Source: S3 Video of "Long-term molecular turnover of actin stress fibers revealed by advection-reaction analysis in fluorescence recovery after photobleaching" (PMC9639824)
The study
The authors use fluorescence recovery after photobleaching (FRAP) over long periods to study the turnover of actin in stress fibres of cultured rat aortic smooth muscle cells (A7r5), and fit the recorded images with a mathematical model.

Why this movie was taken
It is the experimental recording from a single stress fibre to which the model is then fitted. Cells express mClover2-tagged β-actin; a square region containing a stress fibre was bleached with 405 and 440 nm lasers and imaged by confocal microscopy (488 nm). One panel: a cropped region around one fibre, which in this analysis runs along the long (horizontal) axis. Colour is normalised actin fluorescence, from dark blue (0) to dark red (1.0), not separate markers. The clock runs from 0 s, apparently just after bleaching, to 1750 s; 36 frames, so about 50 s apart. Scale bars 1 µm horizontally and 0.2 µm vertically, so the image is stretched vertically. No drug is mentioned for this movie.

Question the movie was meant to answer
How does the distribution of actin fluorescence in and around the bleached part of a single stress fibre change over about half an hour?

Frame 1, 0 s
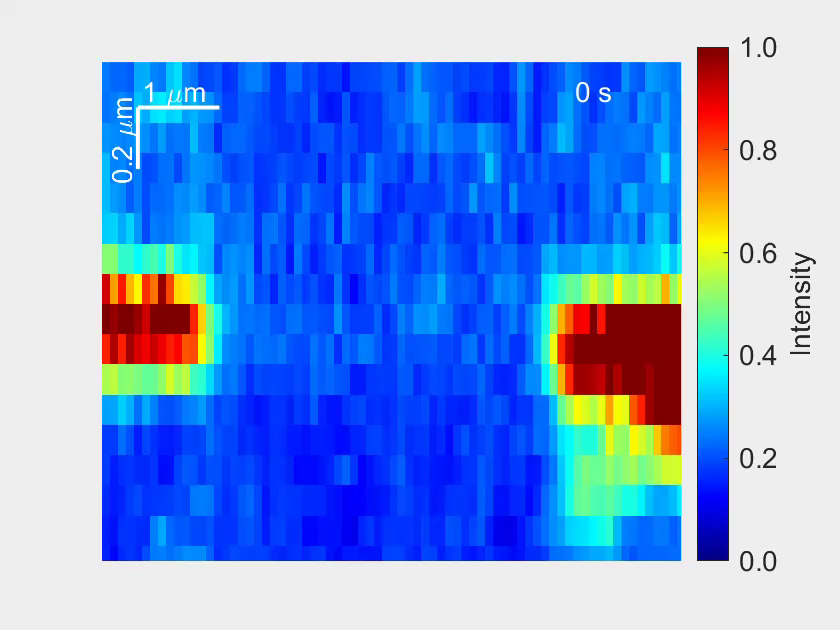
A stress fibre is a contractile cable of actin filaments, cross-linked by proteins such as α-actinin and pulled by non-muscle myosin II; in cells generally, its ends are usually anchored at focal adhesions. It looks permanent, but its actin is known to exchange with a cytoplasmic pool of monomers as filaments lose and gain subunits. Filaments can also slide or be carried along the cable under myosin tension.

Bleaching destroys the fluorescence of mClover2 but should leave the actin in place, so the fibre is probably still continuous and load-bearing across the dark stretch. Here about 4 µm of it has lost its signal, down to roughly 0.2, similar to the surrounding cytoplasm, while the flanking segments remain at or near the top of the scale. The borders are steep, falling over a few tenths of a micrometre, so little labelled filamentous actin has yet moved or assembled inside. The residual signal may include unbleached monomers that have already diffused in, as well as background.

The test is how actin returns: exchange with monomers should brighten the whole gap in place, whereas sliding or transport of filaments should shift or blur the borders. The flank with the broader, branching signal probably includes a neighbouring bundle.

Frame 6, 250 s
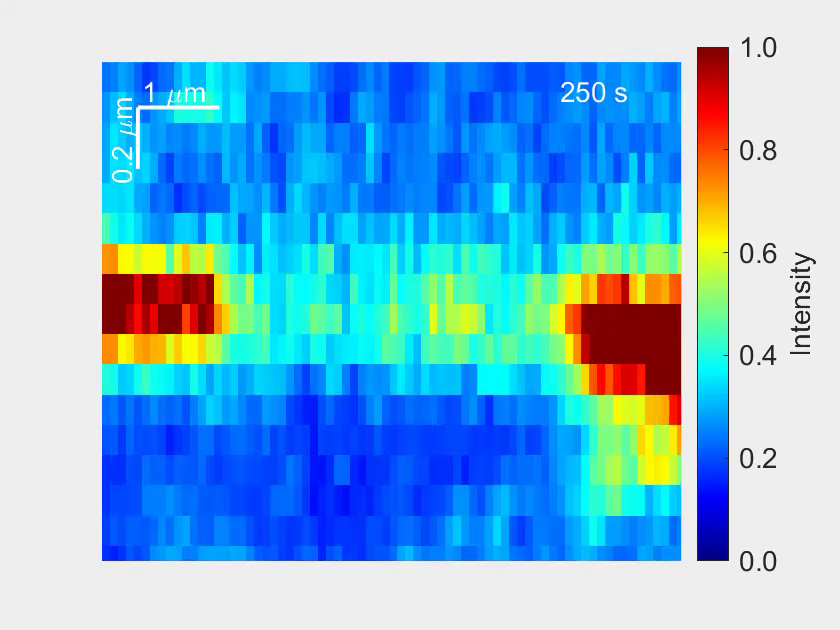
The bleached stretch is taking up fluorescent actin along its whole length, as expected if its filaments exchange bleached subunits for labelled monomers from the cytoplasm. mClover2-actin rises from about 0.2 to 0.4–0.5 in a band aligned with the flanking segments, while the surrounding cytoplasm stays near 0.2–0.3. The new signal is therefore mostly actin retained in the fibre rather than freely diffusing monomer. It is already faintly visible at 50 s and builds gradually, so binding and filament turnover, rather than monomer diffusion, probably set the pace.

The middle brightens about as early as the ends, which argues against labelled filaments simply spreading inward. Brighter patches may mark sites of faster assembly, but they flicker too much to be sure.

Both borders stay fairly steep and shift about 0.2 µm the same way, leaving the gap's length nearly unchanged. The fibre is probably moving as a unit, though stage drift could do the same; neither accounts for the in-place recovery.

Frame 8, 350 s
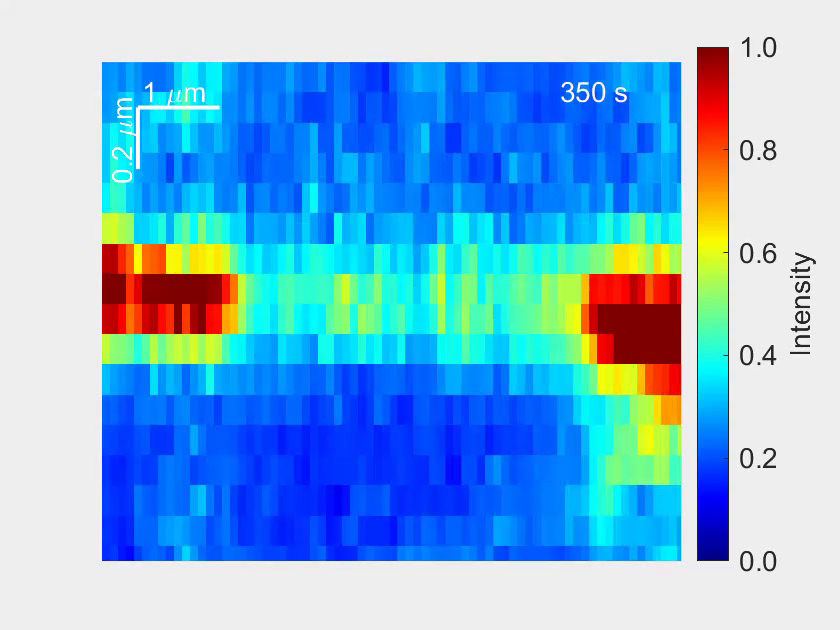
The stress fibre is still holding the labelled actin it has gained, but its net uptake over these 100 s is too small to separate from flicker. The bleached stretch stays mostly at 0.4–0.5, about half the level of the flanks. Much of its actin therefore probably still consists of bleached subunits in filaments that have not yet turned over. The slower gain could mean that a fast-exchanging fraction has largely been replaced and a more stable, cross-linked fraction remains, but the interval is too short to show a plateau.

Both borders shift about another 0.2 µm in the same direction, so the gap keeps its length and neither flank is visibly sliding into it. The presumed neighbouring bundle shifts with them, and the fibre moves slightly sideways. This favours movement of the whole local network, or stage drift, over transport along this fibre alone. The borders remain steep, so there is still no clear sign of filaments mixing across them.

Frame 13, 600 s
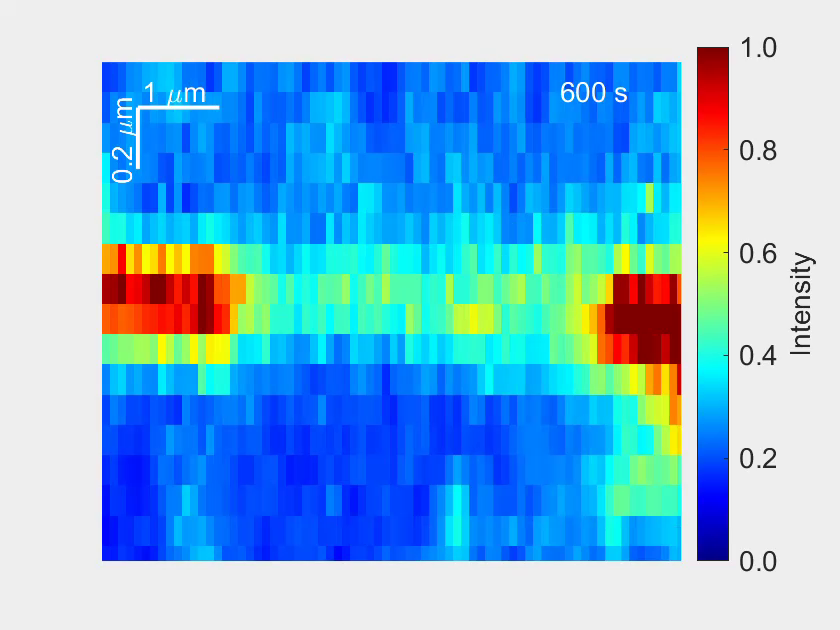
The stress fibre is still exchanging actin, but slowly: over these 250 s the middle of the bleached stretch gains little beyond flicker and stays mostly at 0.4–0.5. That strengthens the idea that a quickly exchanging fraction has been replaced, leaving filaments that turn over much more slowly, probably stabilised by cross-linking.

The borders now add something. Labelled actin forms shoulders of about 0.5–0.65 reaching a few tenths of a micrometre into the gap; the one beside the neighbouring bundle was already faint at 350 s, while the opposite one builds over several frames. The steep borders noted earlier are therefore softening. Short-range filament sliding or mixing could do this, as could faster assembly near the flanks. The gap keeps roughly its length, so neither flank is advancing as a block.

A brighter patch, off-centre toward the neighbouring bundle, recurs from 400 s on. This patch is thus more than flicker, and may mark denser actin or locally faster exchange.

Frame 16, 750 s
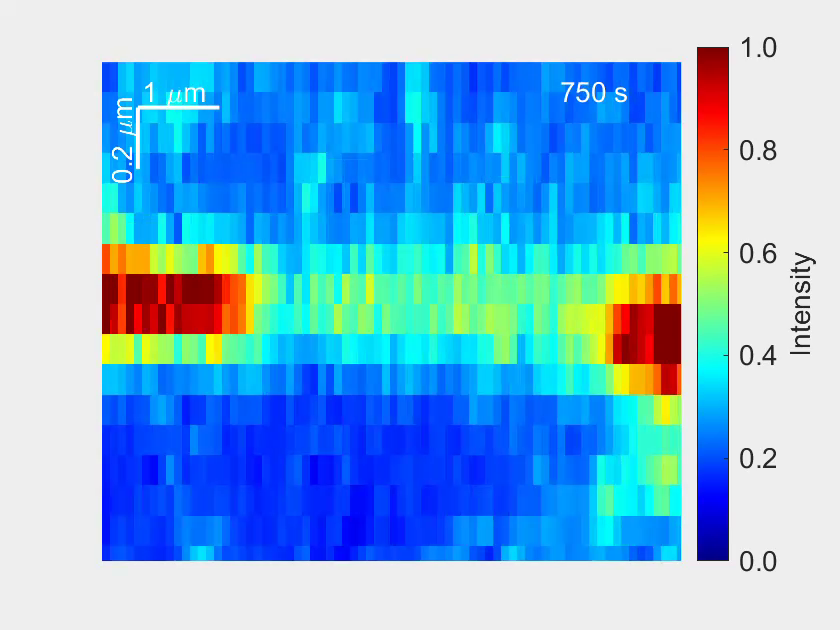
The stress fibre keeps its partial recovery but gains little more labelled actin. The middle of the bleached stretch brightens slightly around 700 s, then returns to about 0.4–0.5, so any net gain is within flicker. The fibre's remaining bleached filaments are probably exchanging subunits slowly, although continued acquisition bleaching could also hide a small gain.

The intermediate-intensity shoulders persist at both ends, so the softened borders were not a passing fluctuation. Both borders move about 0.1 µm in the same direction as before, leaving the gap nearly the same length. Since bleaching they have moved about 0.5 µm, whereas faint structures in the cytoplasm on both sides remain within about 0.1 µm of where they began. The fibre is therefore travelling lengthwise relative to its surroundings, which stage drift alone would not produce. Limited filament sliding or mixing near the borders remains possible, as does faster local assembly, but the flanks are not closing in on the gap.

The off-centre patch is faint but still slightly brighter than the actin around it. It keeps its place about 1.5 µm from the border nearest the presumed neighbouring bundle while the fibre moves, so it belongs to the fibre, as denser actin or a site of faster exchange.

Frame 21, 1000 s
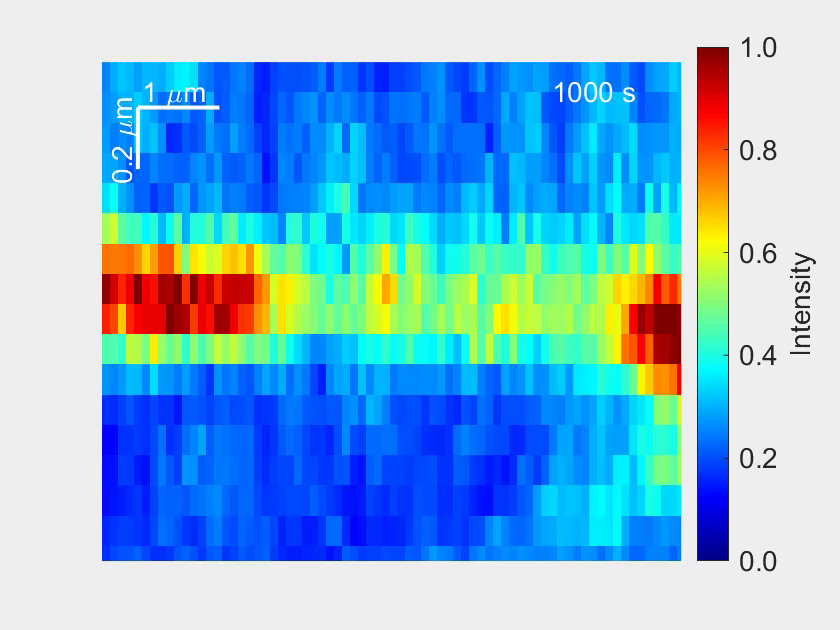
The stress fibre is slowly taking up more labelled actin, so exchange did not stop after the early phase. The middle of the bleached stretch, about 0.4–0.5 at 750 s, is now mostly 0.45–0.6. The gain is uneven and only slightly exceeds flicker, but it fits gradual turnover of a more stable filament fraction.

A second brighter patch stands out from 800–850 s, about 1.6 µm inside the long flank's border, besides the one toward the neighbouring bundle. Both keep their positions relative to the borders, so they are carried with the fibre; they could be denser actin or sites of faster exchange. Just inside the long flank's border the labelled actin stays lower, mostly 0.42–0.48. The long flank dims at 900 s and only partly recovers, possibly through imaging bleaching, defocus or loss of labelled subunits.

Both borders shift about 0.2–0.3 µm in the same direction as before and the gap keeps its length, while faint structures beside the fibre stay put. The fibre is therefore moving past its surroundings as a unit while subunits exchange in place. The shoulders persist without clearly spreading, leaving limited filament mixing possible but not shown.

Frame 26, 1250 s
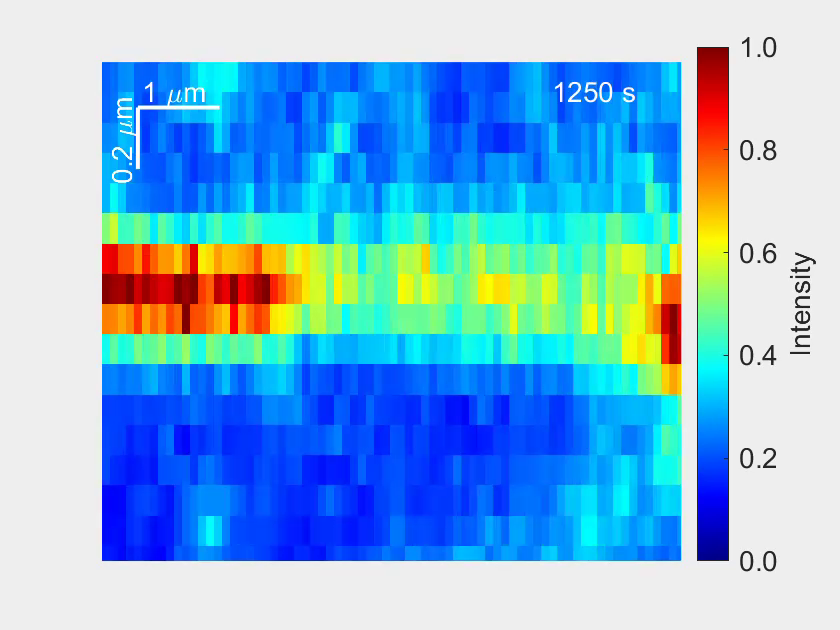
The stress fibre keeps its partly renewed actin, but any further net uptake is too small to resolve. The bleached stretch remains mostly at 0.45–0.6, with patches brightening and fading rather than the whole stretch rising. After about 20 minutes it is still dimmer than the flanks, which fits a fraction of filaments that exchanges subunits very slowly; bleaching during imaging could also offset a small gain.

Both borders move about another 0.2–0.3 µm in the same direction as before, mostly after 1150 s, and the gap remains close to its earlier length. The flank beside the presumed neighbouring bundle shrinks mainly because it is moving out of the cropped region, so this need not mean actin loss. The faint structures closest to the fibre on both sides still hold their places to within about 0.1 µm, so the fibre is moving relative to them rather than being shifted by the stage.

The long flank's border becomes more gradual, its signal falling over about 0.8 µm instead of 0.6 µm around 1000 s, while labelled actin just beyond remains lower than in the middle. Some short-range filament mixing, or faster assembly beside the flank, is therefore likely, but it stays local to the border.

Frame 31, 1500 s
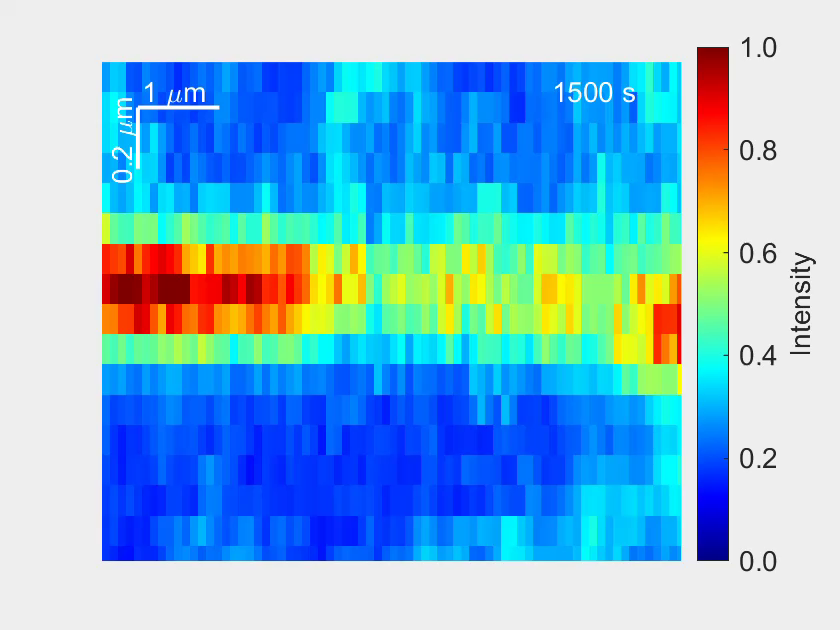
The stress fibre is still moving lengthwise as a unit while its actin exchanges slowly. Both borders advance roughly another 0.2 µm toward the neighbouring bundle, with frame-to-frame flicker of similar size, and the gap keeps its length of about 4.4 µm. There is therefore no sign of local contraction, although the flank beside the bundle is now so close to the crop edge that its border is poorly defined. The faint structures nearest the fibre still stay in place.

The clearer change is in the long flank's border, where the signal now falls over about 1 µm rather than 0.8 µm. Labelled and bleached filaments may be mixing over short distances, or filaments within the bundle may move at slightly different speeds; faster assembly beside the flank could also contribute. The especially long shoulder at 1500 s is a single frame, but the broadening itself spans the interval.

Labelled actin in the middle remains mostly at 0.45–0.65, still patchy, so any further exchange is at the limit of flicker. The flank beside the neighbouring bundle is dimmer from 1300 s, through loss of labelled subunits, imaging bleaching or movement out of focus.

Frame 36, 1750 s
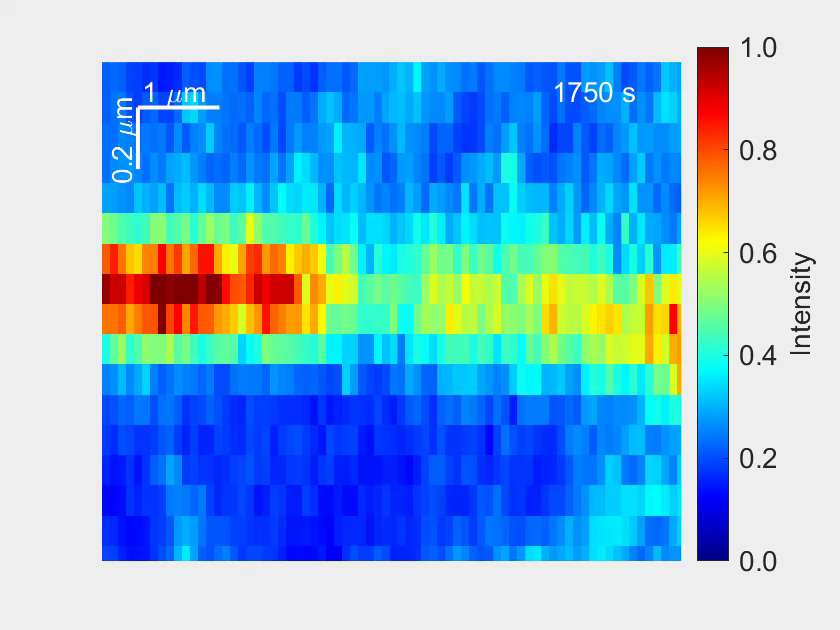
The stress fibre ends the half hour only partly renewed. The gain within this interval is at the limit of flicker, but averaged over several frames the middle of the bleached stretch has climbed from about 0.47 at 300–550 s to 0.55 over the last 200 s, without a plateau, while the long flank has dimmed from about 0.93 to 0.85. From the initial 0.2, roughly half the lost signal has returned, most of it within the first 250 s. This fits a quickly exchanging actin fraction plus one that turns over over tens of minutes or longer, although imaging bleaching may hide part of the late gain.

The extra-long shoulder at 1500 s does not persist at that length, but the long flank's border remains gradual, falling over about 1 µm. Just beyond it labelled actin is lower than in the middle, about 0.4–0.5, a dip that has been present since about 350 s. Inward spread from this flank alone would not leave that dip, so in-place exchange probably dominates, with any filament mixing confined to the border.

The long flank's border still flickers by about 0.2–0.3 µm and the opposite border is nearly out of the crop, but both have moved about 1.4 µm since bleaching. The gap has kept its length: the fibre carried its bleach mark along past nearly stationary surroundings.

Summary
A stress fibre is a contractile actin cable that persists while its subunits are replaced. Bleaching at 0 s left about 4 µm of this fibre at roughly 0.2, between labelled flanks near the top of the scale; the bleached filaments probably stayed in place. By 250 s labelled actin had returned along the whole stretch, to 0.4–0.5, as expected if filaments exchange subunits with a mobile cytoplasmic pool. Recovery then slowed but did not stop: averaged over several frames, the middle rose from about 0.47 (300–550 s) to 0.53 around 1000 s and 0.55 at the end. This fits a quickly exchanging fraction, with a time constant of roughly two minutes, plus a more stable one, probably held by cross-linking.

The whole bleach pattern moved about 1.4 µm toward the presumed neighbouring bundle, both borders at about 0.05 µm per minute, so the gap kept its length while its actin was partly renewed. Faint structures close to the fibre on both sides stayed within about 0.1 µm, so the fibre moved relative to its surroundings. The long flank's border softened gradually, from about 0.4 µm wide to about 1 µm, consistent with short-range filament mixing, uneven filament speeds or faster assembly near the flank.

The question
The movie answers most of this. It clearly shows early recovery throughout the gap (0 to 250–350 s), slow, incomplete recovery afterwards (750, 1250 and 1750 s), and lengthwise displacement of the whole pattern past stationary neighbours. About half the lost signal returned. The simultaneous brightening of middle and ends, and the dip that persists just inside the long flank's border from about 350 s, argue that in-place exchange dominates over spread from that flank.

The movie does not establish what moves the fibre, whether filaments mix at the borders, or how large the stable fraction is. No shortening of the gap is detectable. Imaging bleaching may hide late gain, the brightest signal is clipped at the top of the scale, and one flank nearly leaves the crop.

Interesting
1. The bleach pattern moves about 1.4 µm in 29 minutes while nearby faint structures do not. The fibre could be carried by actin flow or unbalanced myosin tension. I am confident of the displacement and that stage drift does not explain it, but not of the cause. In other cells, removing α-actinin speeds myosin-driven flow of actin along stress fibres (PMC11347286). Tracking labelled focal adhesions along with the bleach mark, with and without the myosin II inhibitor blebbistatin, would test this.

2. Two brighter patches, about 1.6 and 2.9 µm inside the long flank's border, recur over many frames and travel with the fibre, while the stretch just inside that border stays dimmer. They could be denser actin or sites of faster exchange built into the fibre. My confidence is moderate that they are real and low about their nature, because this is one noisy fibre. Comparing pre-bleach density with recovery over many fibres, with α-actinin marked, would test it.

3. The long flank's border broadens over the half hour, yet the dip beyond it never fills. Filaments might slide only short distances because cross-links restrain them. My confidence is moderate for the broadening and low for the mechanism. Photoactivating a narrow actin stripe and following its width, with myosin inhibited or α-actinin depleted, would distinguish sliding from local assembly.

